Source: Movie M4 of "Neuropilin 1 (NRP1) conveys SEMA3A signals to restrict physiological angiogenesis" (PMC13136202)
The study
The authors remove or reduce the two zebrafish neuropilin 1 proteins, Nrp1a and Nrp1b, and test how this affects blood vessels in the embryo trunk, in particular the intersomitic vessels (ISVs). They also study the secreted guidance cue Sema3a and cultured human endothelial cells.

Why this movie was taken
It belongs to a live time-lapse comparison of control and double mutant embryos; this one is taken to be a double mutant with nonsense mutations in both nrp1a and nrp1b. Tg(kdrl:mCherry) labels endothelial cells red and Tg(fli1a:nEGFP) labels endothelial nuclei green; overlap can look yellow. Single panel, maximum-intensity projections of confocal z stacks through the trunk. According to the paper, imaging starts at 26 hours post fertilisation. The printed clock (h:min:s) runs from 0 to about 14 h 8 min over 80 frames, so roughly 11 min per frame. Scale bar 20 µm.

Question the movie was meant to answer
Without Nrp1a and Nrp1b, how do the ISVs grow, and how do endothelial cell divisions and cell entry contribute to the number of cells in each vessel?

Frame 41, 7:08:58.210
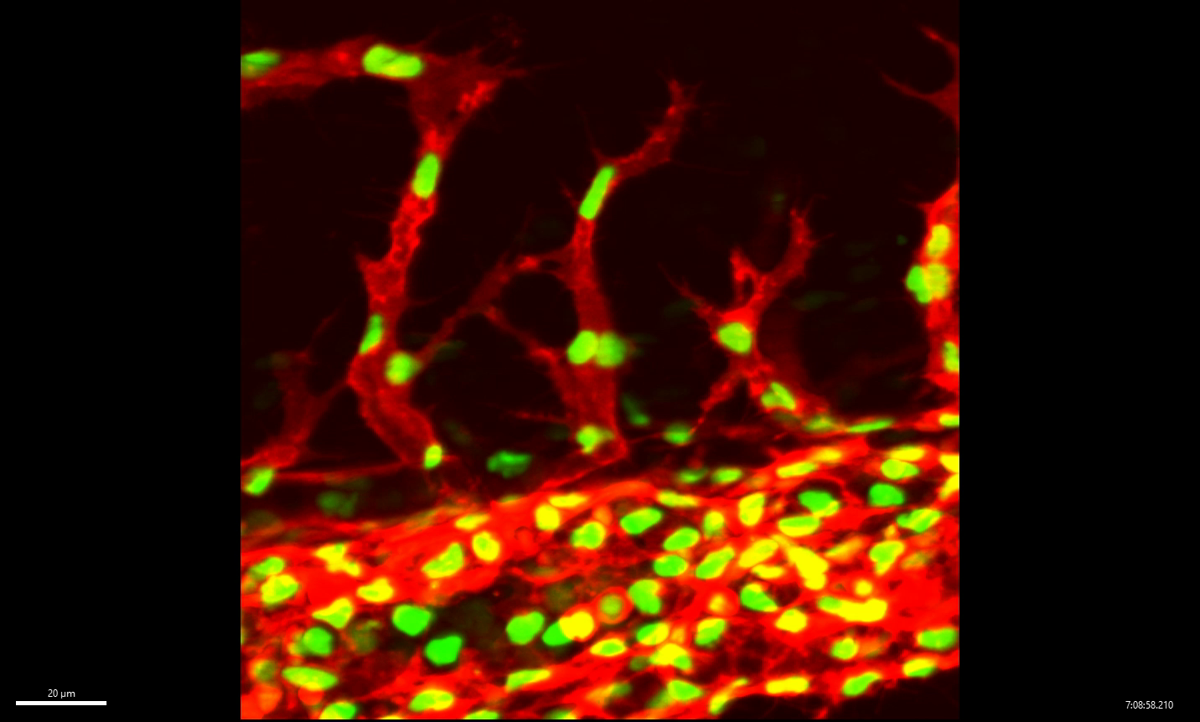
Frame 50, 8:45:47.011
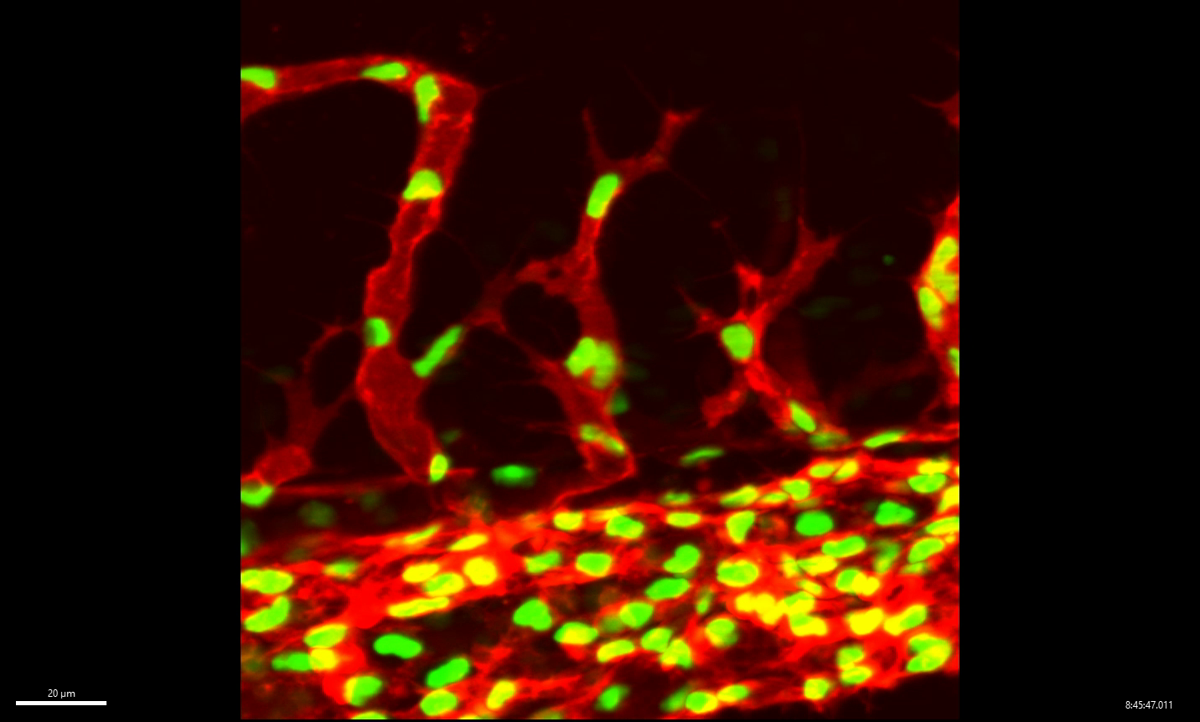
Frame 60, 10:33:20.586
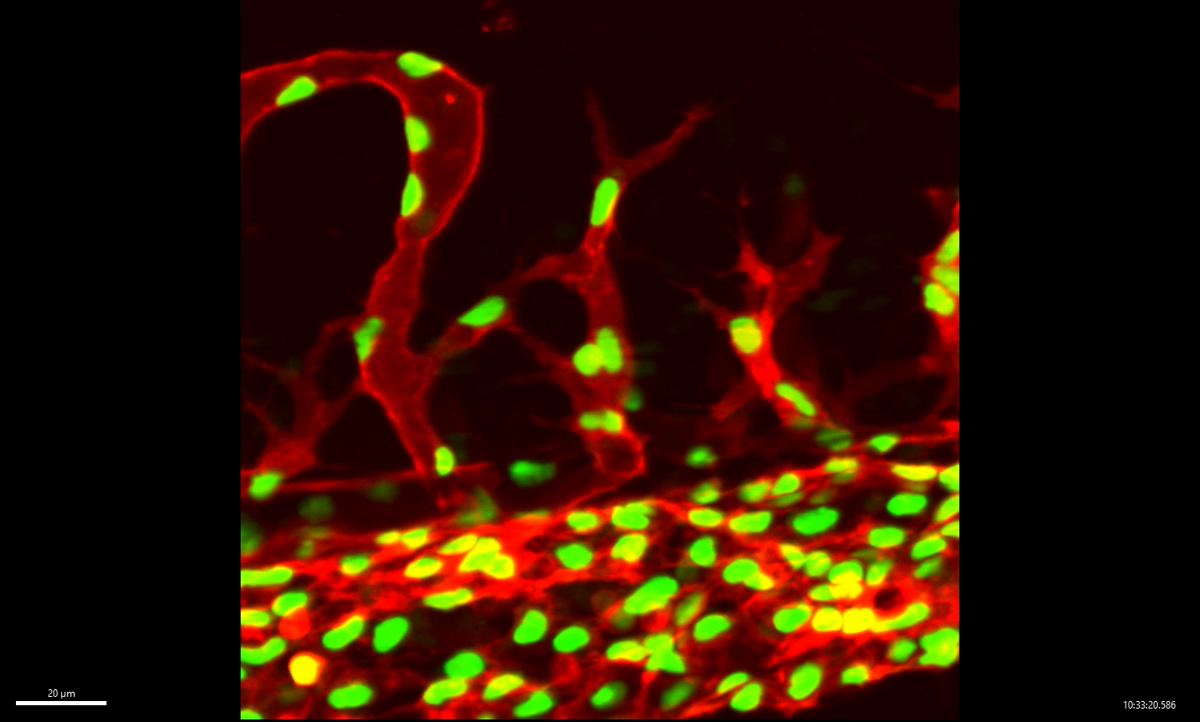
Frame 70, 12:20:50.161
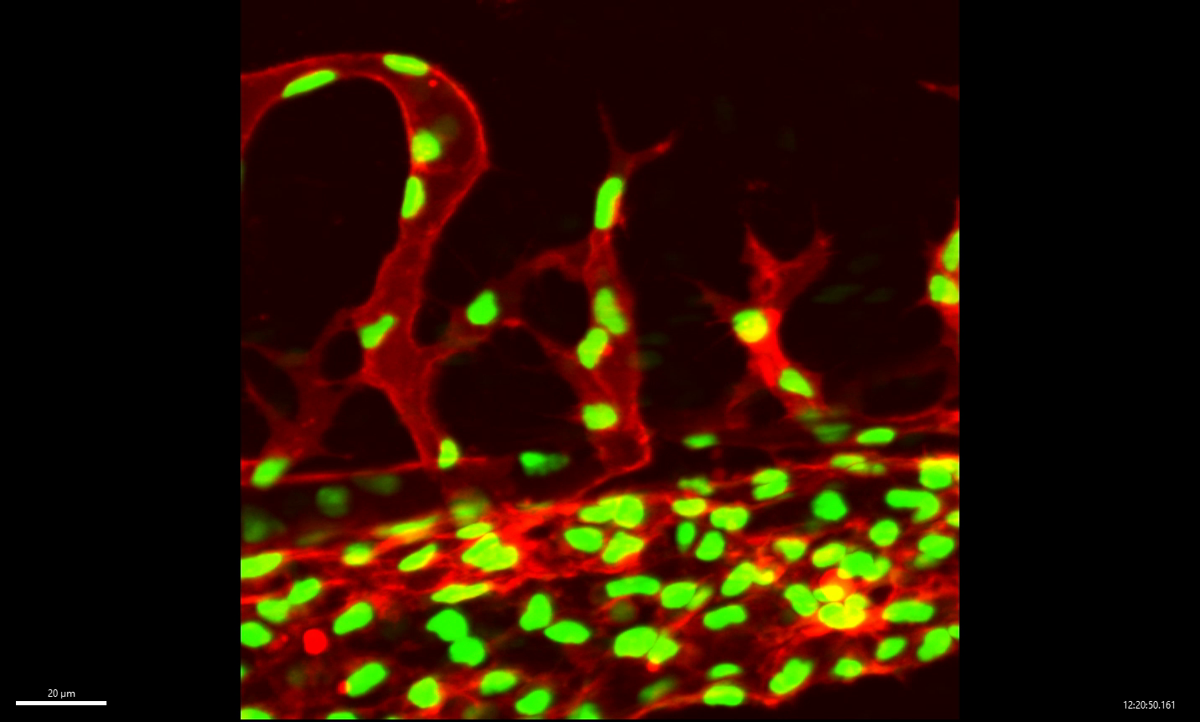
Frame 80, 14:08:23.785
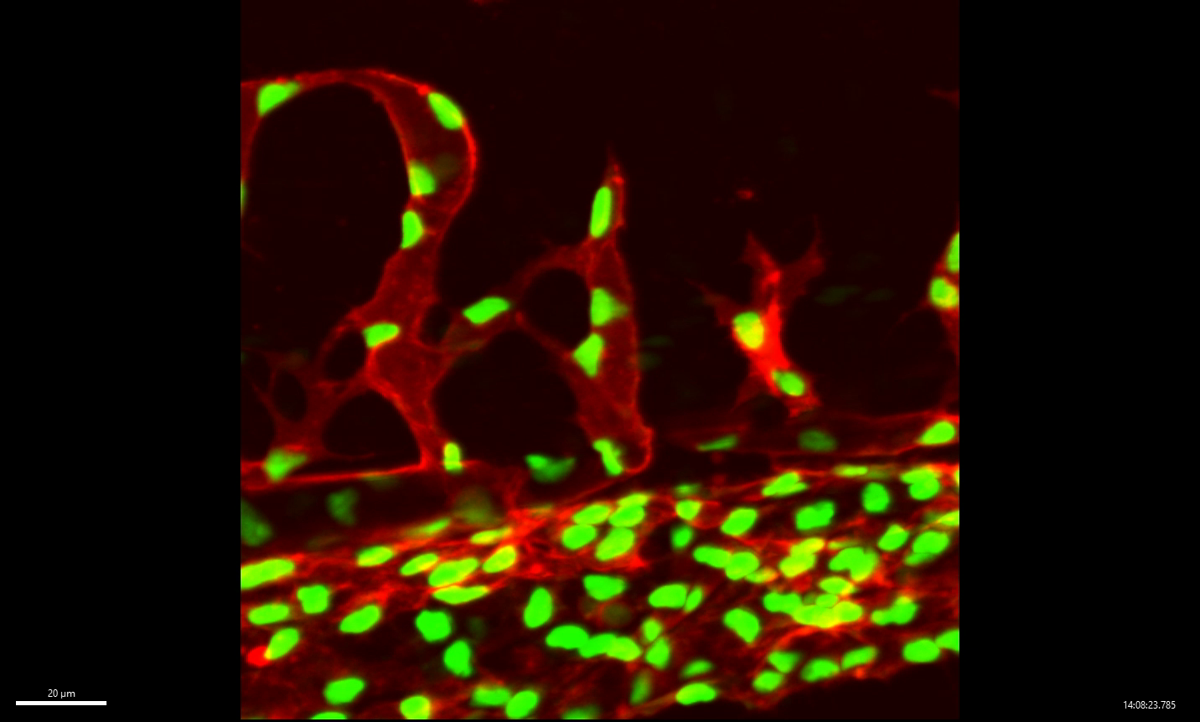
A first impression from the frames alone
The dorsal vessel supplies cells to the ISV from above, once after division and later without one. Seen: a dorsal cell disperses its nuclear EGFP at about 7:30, yields two nuclei by 7:52, and one rounds the bend into the ISV by 8:46. Another dorsal nucleus reaches the ISV shoulder by 14:08 without dividing, while the dorsal vessel between the parting nuclei thins. No aortic entry is clearly seen over the same period. Inference: the direction of cell supply may be reversed, ventrally directed, in connected vessels. Counts that treat all non-division gain as aortic entry would misassign these cells.

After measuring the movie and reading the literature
Dorsal sister cells slide down into trunk vessel
In one blood vessel of one fish lacking both neuropilin 1 proteins, a cell in the dorsal vessel that already reached into the top of the trunk vessel divided, and afterwards one daughter nucleus moved down into that vessel and the other reached its shoulder; whether the missing proteins matter is untested.

What cannot be tested comes first. There is one double-mutant movie with labelled nuclei, and in it one dorsally connected trunk vessel fully in view. Flow, polarity and arterial or venous fate are not labelled. Cause and dependence on neuropilin 1 are therefore open.

In that vessel a downward movement is real. A dorsal cell divides at frames 42-44. One daughter nucleus rounds the bend by frame 50 and ends about 23 µm lower, relative to a basal nucleus of the same vessel. A second nucleus drops over the shoulder in the last six frames, by about 7 µm net. The first reader took it for another cell. Tracking shows that it is the sister, so the count is one lineage, not two entries.

During division the nuclear GFP filled the cytoplasm and outlined the mother cell. It passed the bend and reached about 7 µm into the vessel before either nucleus moved there; earlier frames are dark at that place, and the same readout outlines another dividing mutant cell. I had first read fainter signal further down as the same cell; a dark gap separates it, and I withdraw that. The mother already lined the shoulder, which meets half of the reader's own refutation condition. Against a simple nuclear shift, the lead nucleus ends about 10 µm past the outline, and the resident nucleus also moves down by about 11 µm. Some true displacement is likely. It coincides with widening of the upper vessel, which shows timing, not cause.

The vessel's own top nucleus stalled while a bridge from the neighbouring segment was already present. That the mother came from that neighbour is inferred.

In the control movie, 0 of 3 vessels received a nucleus from above, and 0 of 2 daughters of a junctional division entered; leading nuclei climbed. But small ventral shifts within control vessels also occur, one of about 5 µm, and the mutant vessel's late, branched, one-sided geometry is a confound.

The paper prints this embryo in Fig. 2d with a mitosis asterisk at this division. It scores recruitment from aorta or cardinal vein, with arrows at vessel bases; the claim that all other gain was taken for aortic entry is not supported. Fig. S3 shows fixed morphants and cannot address this.

The nearest opened paper reports slight ventral movement in future arterial vessels; another reports the opposite traffic from venous ones and no migration in arterial ones. What remains new is a single tracked case. Photoconverting bridging cells in late and timely vessels of both genotypes would decide whether Nrp1 matters.

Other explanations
1. Active ventral or upstream migration in a prospective arterial ISV (about 0.25 as main cause; can add to the best explanation). For: both upper nuclei and the lead daughter move ventrally, beyond the old cell outline; published ventral polarity in future arterial ISVs before perfusion. Against: another study found no migration in arterial ISVs, and the published movement is slight. Untested: flow, polarity and fate are not visible.
2. Reversal of cell supply caused by loss of Nrp1 (about 0.05). For: 0 of 3 control ISVs show it. Against: 1 mutant vessel, 1 lineage; this ISV is late, branched and one-sidedly connected, unlike the controls; and small ventral shifts occur in the control too, e.g. the ISV2 upper nucleus moves from y 272 to 294, about 5 µm, at frames 72-78, and the ISV3 lower nucleus descends after its division.
3. Projection or drift artefact (about 0.05). Against: about 23 µm relative to a nucleus in the same vessel over 30 frames. For: the sister's late drop includes a shared downward shift and is seen in only six frames.

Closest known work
Nearest: PMC6737902 (opened). Wild-type future arterial ISV cells stay put or move slightly ventrally, with ventral polarity before perfusion. Same: ventral movement in a primary ISV. Left as new: a tracked division at the bend whose daughter comes to lie in the ISV, seen once, in a mutant.
PMC6294260 (opened): cells of venous ISVs move up into the dorsal vessel; no migration in arterial ISVs. Same junction, opposite direction.
PMC4275597 (opened): leading cells in regenerating fin turn back and migrate backwards to form arteries. Different tissue.
PMC4401640 (abstract only): polarised EC migration in vessel regression, perhaps relevant to thinning.
Blum 2008 (ISV cell rearrangements) was seen only as a reference; not opened, and it may already describe such exchange.

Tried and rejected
Second independent dorsal entrant: rejected, it is the sister. Mother cytoplasm reaching 50-55 µm: my own first reading, withdrawn after the finer profile showed a dark gap. Drift as whole cause: rejected. Same event in control: 0 of 3 ISVs, though small ventral shifts within control ISVs do occur. Mitotic outline in the control junction division: too dim to judge cell extent. New basal entry after frame 43: none seen. Flow: the faint green body in the lumen stays near-static for several frames, so not judged. Thinning as a sign of parting cells: width also fell earlier. All non-division gain counted as aortic: not supported by Fig. 2.

